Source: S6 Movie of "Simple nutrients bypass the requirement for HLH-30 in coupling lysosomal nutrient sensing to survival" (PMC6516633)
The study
The authors starve C. elegans larvae, feed them again with bacteria or with a defined liquid medium of simple nutrients (CeMM, C. elegans maintenance medium), and test what the transcription factor HLH-30, the worm ortholog of the mammalian MiT/TFE family, does in survival.

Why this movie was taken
It is one of six movies showing wild-type and mutant worms after different feeding schedules. These are hlh-30(lf) worms (tm1978 deletion, strong loss of function), starved for 33 h in salt solution (M9) at the first larval stage (L1), kept in CeMM for 15 h, then placed for 48 h on agar dishes seeded with E. coli OP50. Single view through a Leica M80 stereomicroscope (1.25× objective, colour HD camera); no fluorescent marker or label. In the study's assay, worms are scored alive if they move spontaneously. All six movies have the same magnification. No scale bar or clock is printed, and the frame interval is not stated; about half of the frames are duplicates.

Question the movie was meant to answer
What is the condition of the mutant worms after this feeding schedule, judged by whether and how they move and by their appearance?

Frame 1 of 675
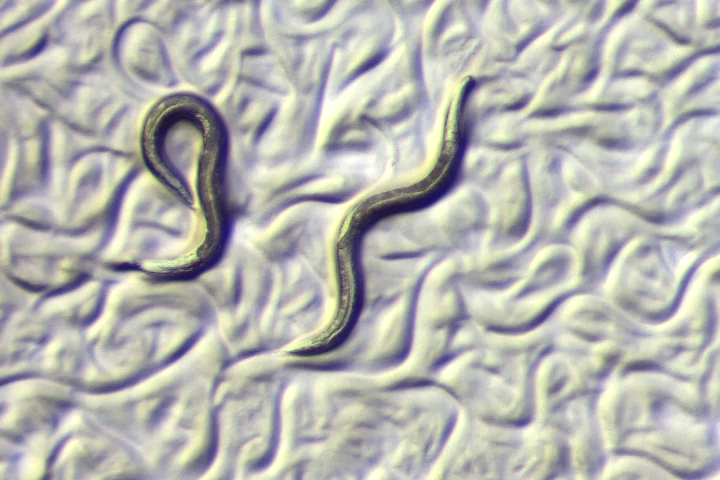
Two *C. elegans* lacking functional HLH-30 lie on a bacterial lawn after starvation, a period in simple nutrients and 48 h of bacterial food. A worm crawls when its motor neurons contract dorsal body-wall muscle while relaxing ventral muscle, and the reverse, sending bends along the body. The pharynx pumps bacteria into the intestine, whose cells digest food and store fat and other reserves. In other work, HLH-30/TFEB enters nuclei during fasting and switches on autophagy, lysosomal and lipid-breakdown genes that let cells live off their own stores. The movie probes whether mutants given CeMM before bacteria are viable and vigorous, with spontaneous movement as the test.

Both animals have grown: each is roughly four times as long as starved L1 mutants filmed at the same magnification, so they have left L1 arrest. They also look well nourished, with full, smooth-sided bodies and a dark, granular trunk, probably from intestinal contents and stores, between paler ends. One holds a sinuous crawling posture, and the other is folded into a deep loop like those worms make when turning. Grooves crisscross the lawn, so worms have crawled here, and one groove runs up to the more tapered end, probably the tail, of the sinuous worm. Posture alone cannot prove life; whether these two move is still to be shown.

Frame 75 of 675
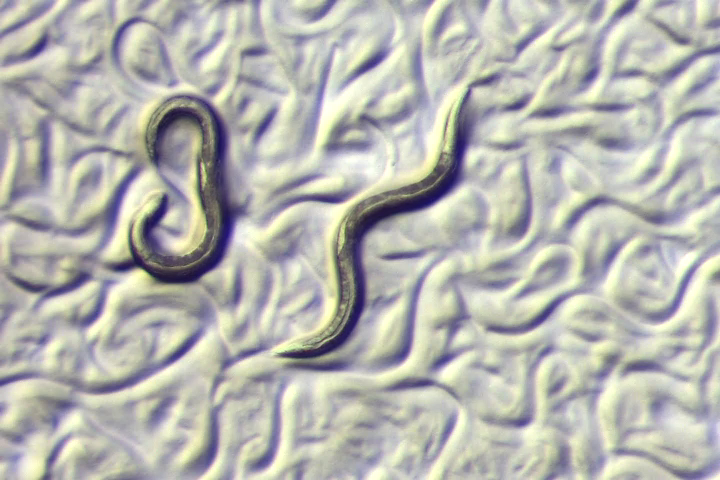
Both HLH-30-deficient worms are alive by the study's criterion: they crawl on their own, one changing direction. The folded worm drives forward with its blunt lower end, evidently the head, which hooks back toward its own body. The rest follows the same track, with a pale mid-body patch shifting headward and the tapered tail drawing back along the loop.

The sinuous worm swings its head sideways and creeps forward, then reverses from about frame 50: its tail first advances, then slides back into the groove, while the head withdraws and leaves a fresh one. This supports the earlier guess that the lower end is its tail. In other work, reversals depend on command interneurons shifting drive from forward to backward motor neurons, so that circuit and the muscles probably still function. The pale patch is a small lens set against one flank just behind mid-body, which is where the vulva forms. In other work, a lumen opens in the vulval tissue during the fourth larval stage, L4 (PMC4464634), so the patch is probably the developing vulva and these worms are probably near L4, though this resolution cannot prove it.

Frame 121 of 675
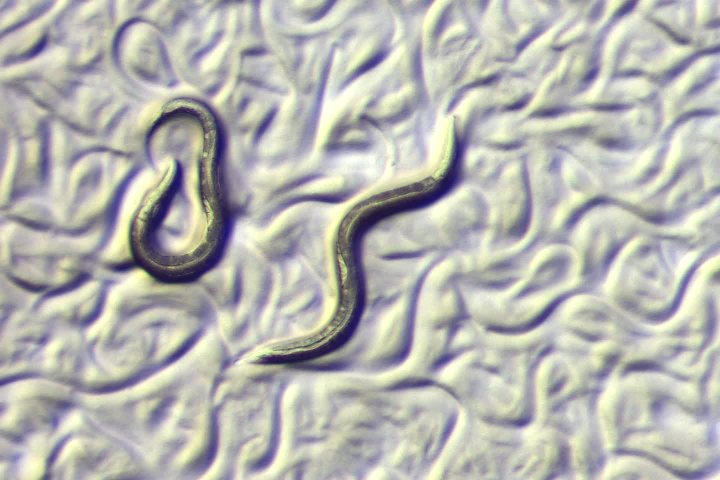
Both mutants keep moving, in opposite gears. The folded worm crawls forward briskly at first, then slows almost to a standstill: its head lifts out of the hook, reaches up toward its tail, then bends toward its own trunk, while the rear of the body draws around the upper loop along the same track. Steering by the head while the trunk simply follows is normal forward crawling, with bends probably passed back by motor neurons that sense stretch.

The sinuous worm is still reversing. Its trunk slides backward throughout, easing off early and then picking up a steady pace, while the tail pushes back along the groove and the pale head withdraws, its tip flicking from side to side. The whole trunk slides through fixed bends, so body-wall muscle is producing coordinated backward thrust rather than local twitches.

The pale mid-body patch is carried headward in the folded worm and tailward in the other. A patch at a similar place in both fits an anatomical structure, probably the developing vulva, rather than gut contents.

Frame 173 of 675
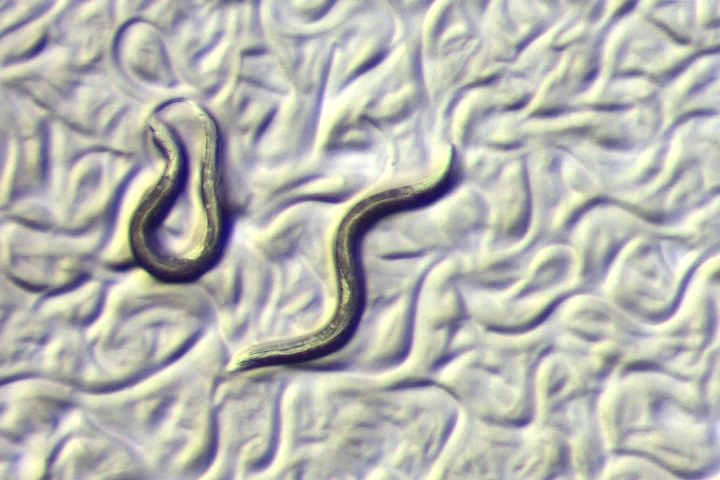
The folded mutant rests briefly, then sets off again at its fastest forward pace so far. While its trunk is still, its head leans toward its own trunk; the whole body then slides forward as the head swings back the other way and crosses the gap to reach the groove its tail has been leaving. These swings fit alternating dorsal and ventral neck-muscle contractions, commanded by head motor neurons. The trunk follows the same loop: the thin tail draws around the top and the pale patch slides headward into the lower bend. Contact with its own track or tail may guide the next turn, but no such response is visible yet.

The sinuous mutant is still backing up, a little more slowly. Its head withdraws steadily, leaving an empty groove, and its tail pushes further back along its own, while the trunk slides through bends that barely shift.

Both worms thus sustain directed movement rather than isolated twitches, and their trunks stay dark and full.

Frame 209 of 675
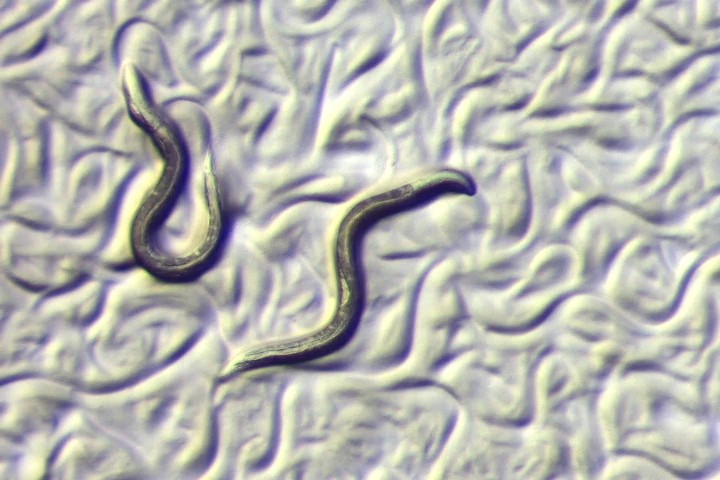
The folded mutant now crawls out of its loop, choosing a path away from its own tail. Its head reaches the old tail groove but does not follow it. It crosses outward and straightens, arriving at the foot of another, curved groove, while the tail slips back along its track at a fast, even pace. The trunk slides around the lower bend, so the whole body is being pulled forward. Touch from its own groove therefore did not dictate its route, and head motor neurons probably set the new direction.

The sinuous mutant ends its reversal and begins to go forward. Its tail slips back a little further, then the trunk stops at about frame 190 as the head swings to the opposite side, leaving its former groove empty. Within about ten frames the trunk and pale patch start to slide headward, slowly at first, and the tail draws off its furthest point in the groove. In other work, reversals often end in a head turn before a new forward run. This worm shows that sequence, so its switch from backward to forward drive probably works.

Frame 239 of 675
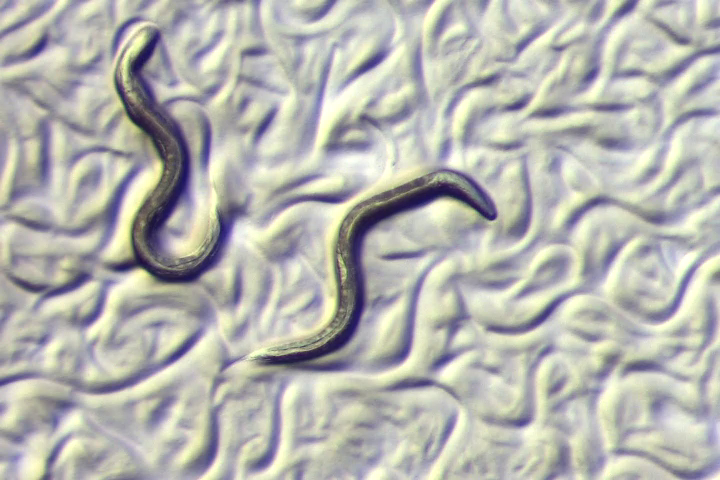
The sinuous HLH-30-deficient worm turns its new start into a steady forward run. Its head curls further to the side to which it had just turned and pushes out that way. Meanwhile, its tail pulls out of the groove and the pale mid-body patch shifts headward at an even pace. The whole body is therefore advancing rather than just the neck uncurling. In other work, this reverse-turn-forward sequence depends on drive returning to the forward command interneurons and motor neurons, so that switching probably still works in this mutant.

The folded worm keeps crawling forward, its tail drawing down into the lower bend as its head arches over. The head now bends along an existing curved groove. Groove walls may guide it, although its own neck bending would give the same path.

Both mutants are now moving forward, with no visible stiffness or paralysis.

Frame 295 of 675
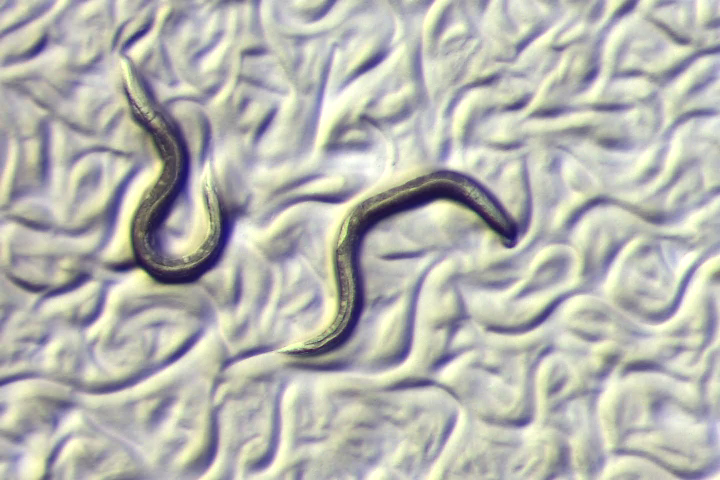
The folded HLH-30-deficient worm switches from forward to backward crawling. Its head first uncurls and reaches out beyond the curved groove while the tail is pulled a little further into the lower bend, so the earlier idea of groove guidance loses support. After a brief stall, the head withdraws faster than it had advanced, leaving an empty furrow, and the reversal has run out by the end after about one-seventh of a body length. A dark mark at the base of the pale head, perhaps where pharynx meets intestine, is carried backward too, and the tail slides up its old groove. The whole body is therefore reversing, which suggests that backward command interneurons and motor neurons have taken over. Nothing visibly touches the head, so the switch could be spontaneous or a response to an unseen cue.

The sinuous worm continues its forward run, its head swinging slightly as it advances and its tail leaving the groove behind, but it slows almost to a halt near the end. Forward-backward switching has now been seen in both mutants.

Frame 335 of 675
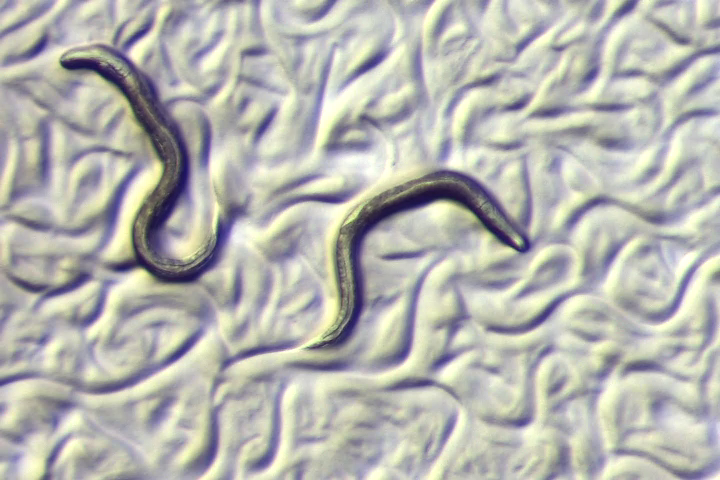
The folded HLH-30-deficient worm ends its reversal and starts a new forward run on a different heading, completing the reverse-turn-forward sequence seen earlier in its neighbour. It hardly moves at first, then its head tip bends sharply to one side, leaving the old furrow empty. The trunk begins to advance at about the same moment: the mark at the base of the head shifts headward, and the tail draws down its track into the lower bend. Neck muscles therefore set the heading as body-wall muscle starts to drive the animal along it. The reversal was short and the change in direction moderate, so this is probably routine reorientation during exploration rather than a strong escape response, although its trigger remains unknown.

The sinuous worm rests briefly, then resumes its slow forward run, its head pushing out as its tail pulls further from the groove. Both mutants can thus stop, back up, turn and resume, so their locomotor circuit and muscles probably retain coordinated function after this feeding schedule.

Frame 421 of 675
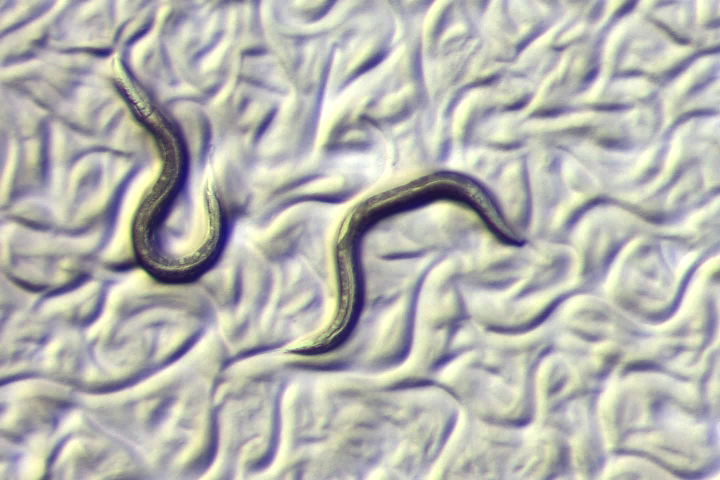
Both HLH-30-deficient worms crawl forward, pause, then switch to backward crawling within a short span. The folded worm extends its head along the new heading while its tail draws into the lower bend. It rests from about frame 367 and starts backing near 380: its head and the mark at its base retreat together, and the tail slides back up its old groove until the reversal runs out at the end. The sinuous worm advances, stalls from about 361, and starts backing near 390, roughly ten frames after its neighbour. Its tail then slips back past its starting point as the head withdraws, which ends its long forward run.

Two reversals so close together could be chance, but a shared cue such as vibration is possible. In other work, plate taps make worms back up through touch neurons acting on backward command interneurons. The lawn shows no visible jolt, and the staggered starts give such a cue little support.

The folded worm's head is pale up to the mark, with the dark trunk behind it, supporting a pharynx-intestine boundary there. Both worms still produce coordinated thrust in either direction.

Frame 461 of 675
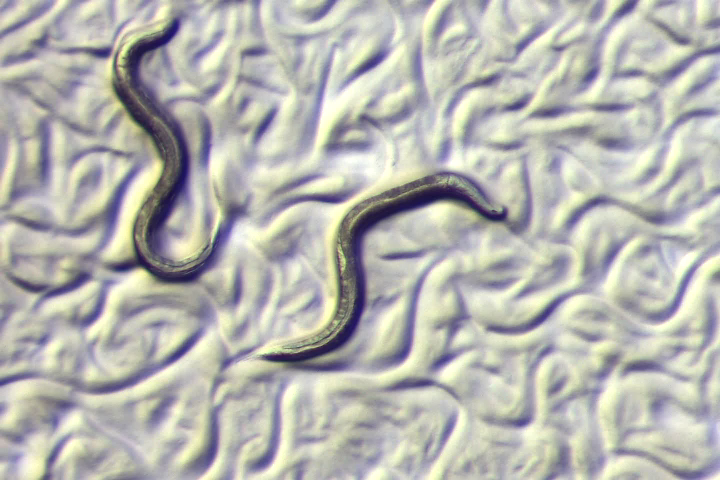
The two HLH-30-deficient worms part ways after reversing almost together. The folded worm turns forward again: its head does not re-enter the furrow it had just backed out of, but bends to the other side into the older furrow from its earlier run, then reaches onward. Neck steering thus picks a new heading at the junction. The mark at the base of the head travels with it, and the narrow tail draws down its track into the lower bend, so thrust is spreading along the whole body rather than only the neck.

The sinuous worm keeps backing up. Its tail slides along the old groove fairly quickly at first, then slows almost to a stop. Its head withdraws and, late on, the tip flicks to the opposite side, as at the end of its earlier reversal. Head motor neurons are probably sampling a new heading, though no forward run follows yet.

The different reversal lengths show that each worm controls its own run, but they do not exclude a shared trigger at the start. Both bodies stay supple and dark.

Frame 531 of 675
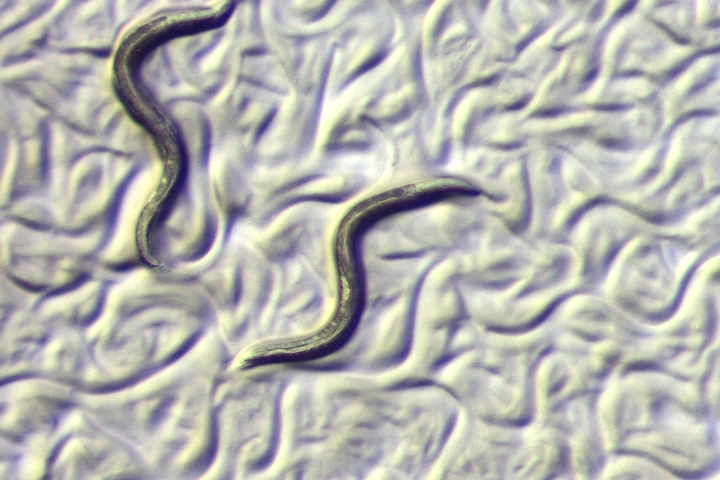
The folded HLH-30-deficient worm turns its last reorientation into a sustained forward run. Its head nods from side to side as it extends onto lawn ahead, while the narrow tail is pulled around the lower bend and leaves an empty groove. The trunk bends stay nearly fixed as the body slides through them, so body-wall muscle is passing thrust from head to tail behind a steering neck.

The sinuous worm first pauses: its head tip swings across while trunk and tail barely move. It then backs up again, with the head, the mark at its base and the pale mid-body patch all shifting tailward as the tail pushes further along its groove. The late head flick in the last note therefore did not end the reversal or start a forward run. Backward drive probably lapsed briefly and then resumed, while head motor neurons kept the neck moving. Neither mutant is weakening visibly.

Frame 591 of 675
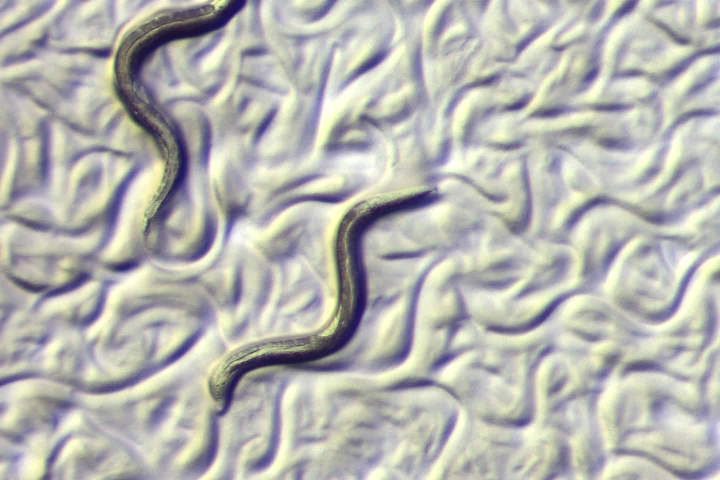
The sinuous HLH-30-deficient worm commits to a longer reversal, backing steadily without another pause. Its tail bends into a groove branching sideways and slides further along it, while the head withdraws and leaves its own furrow empty. The mark at the base of the head and the pale mid-body patch both move tailward through trunk bends that hardly shift, so the whole body is being driven backward. The new bend forms at the tail, which fits backward crawling, where bends start at the rear and travel headward; the groove wall may also be steering it. The head switches its curve and then straightens, so neck muscles still flex during the reversal.

The folded worm continues its slow forward run. Its head has passed out of view, but its narrow tail keeps drawing up out of the lower bend and leaves the curved groove empty. Both mutants still crawl with coordinated body bends, and their trunks remain full and dark.

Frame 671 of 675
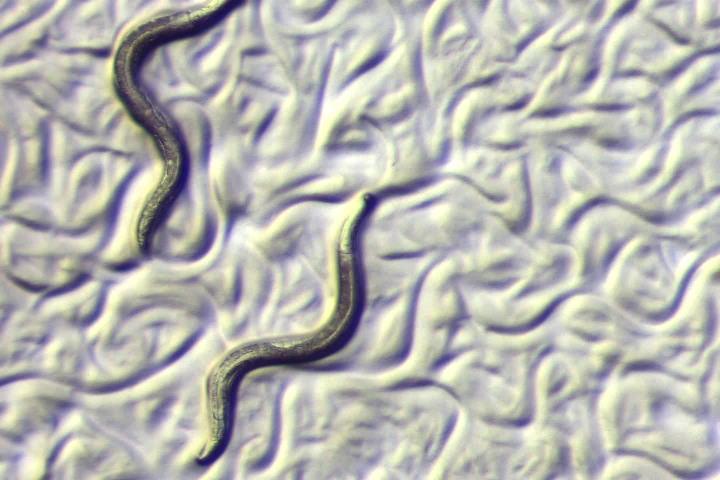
The once-folded HLH-30-deficient worm ends its forward run, reverses, then stops. Its tail first draws a little further up the curved groove and stalls, then slides back down past its starting point. Thicker trunk follows into the stretch the narrow tail had occupied, so the body is backing up. The trunk comes to rest from about frame 661. Its head is out of view, so the trigger cannot be judged.

The other worm was already reversing, so no shared cue is needed here. It backs steadily, then slows almost to a standstill at the end: the tail extends along the side groove, and the mid-body patch and the mark at the head's base both move tailward. Its nose hooks to one side, then swings back, showing the neck muscles remain active as backward drive fades.

Both mutants are alive by the movement criterion, with coordinated crawling, frequent switching and full, dark trunks. After CeMM and then bacteria, these two animals look vigorous without HLH-30. In the companion movie, mutants put straight onto bacteria for 48 h stay close to L1 size and do not move, which makes a benefit from CeMM likely; how many siblings survived is not shown.

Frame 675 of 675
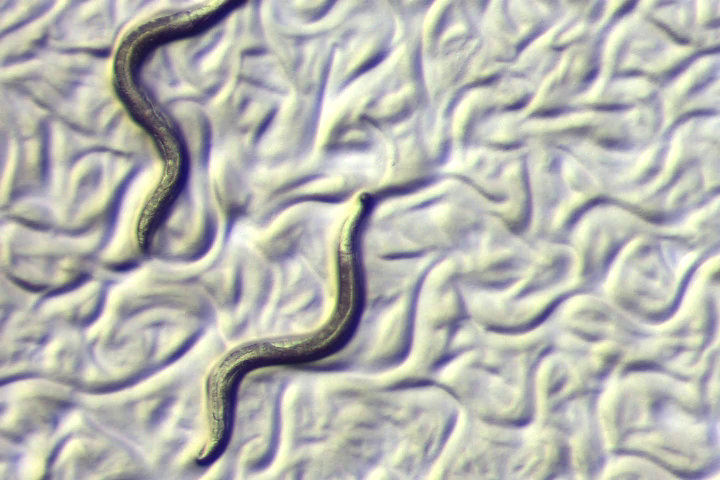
Both HLH-30-deficient worms are at rest over these last few frames. The sinuous worm moves at most the tip of its head, which tilts slightly to one side, continuing the swing reported in the last note. The mark at the base of its head, the pale mid-body patch and the tail stay put, so neck muscles, probably under head motor neurons, are flexing without detectable body thrust. The other worm's tail and trunk hold their positions, extending the stop that followed its reversal. Both have paused before and then moved again, so this stillness is no sign of fatigue, and what each would do next cannot be read from it.

The earlier conclusion stands: both mutants moved spontaneously in both directions and still have full, dark trunks, so these two are alive and mobile after CeMM and then bacteria.

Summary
A worm crawls by passing alternating dorsal and ventral muscle bends along its body. Head motor neurons steer, and in other work command interneurons select forward or backward drive. Both HLH-30-deficient worms used this system throughout; times are frame numbers because the interval is unknown.

The folded worm crawled forward from about frame 10, with a short rest near 130, left its loop by 209, and backed up between about 265 and 295. It turned its head and went forward from about 300, paused near 370, reversed from about 380 to 419, ran forward to about 620, reversed again from about 627 to 661, and then rested. Each reversal covered about a sixth of its body length.

The sinuous worm first crept forward, backed along its tail groove from about 50 to 190, swung its head and ran forward from about 197, with a rest near 295. It stalled from about 361, reversed from about 390, paused between 461 and 485, then backed steadily, stopping at about 669. Its trunk slid through nearly fixed bends, showing whole-body thrust rather than twitching. Both trunks stayed dark and full, suggesting feeding and stored reserves.

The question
Both visible mutants are alive, mobile and apparently well nourished after starvation, CeMM and then bacteria. Spontaneous, coordinated crawling in both directions is clear by comparing frames 1, 173 and 335 for both worms, and frames 531 and 671 for the sinuous worm's long reversal. Full, dark, supple bodies are visible throughout. Each worm is roughly four times as long as starved L1 mutants filmed at the same magnification, so growth has resumed.

The companion movies give the contrast. Mutants starved for 33 h still wriggle, whereas mutants put straight onto bacteria for 48 h are close to L1 size and motionless. Wild-type worms given CeMM and then bacteria crawl too, and are similar in length or somewhat longer. CeMM therefore probably rescued the mutants. The answer is clear for these two animals, but a few worms per movie give no survival rate, and dead or feeble siblings could lie elsewhere. Normal speed and exact developmental stage also remain unmeasured.

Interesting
1. Both worms switch direction often and travel little: the folded worm gains about one body length overall. This could be food-induced dwelling, which in other work is a state of low speed and frequent reorientation on a lawn (PMC10752585), or altered foraging after starvation or HLH-30 loss. The switching is certain, its cause is not. Track speed and reversal rate in fed and starved wild-type and mutant worms, on and off bacteria.

2. Both worms paused and then reversed close together, the folded one near frame 380 and the sinuous one about ten frames later. A shared vibration is possible, but the stagger, the lack of a visible jolt and the frequency of reversals make chance more likely. Record many worms with a vibration sensor, and test touch-insensitive *mec-4* mutants.

3. A pale, lens-shaped patch lies against one flank just behind mid-body in both worms and travels with the tissue. It is probably the developing vulva, whose lumen opens during L4 (PMC4464634). With the body size, this suggests the mutants resumed development and reached about L4; confidence is moderate. Check by high-magnification DIC and a vulval reporter. Staining fat with fixed Oil Red O would separately test whether the dark trunk holds lipid stores or mainly gut contents.

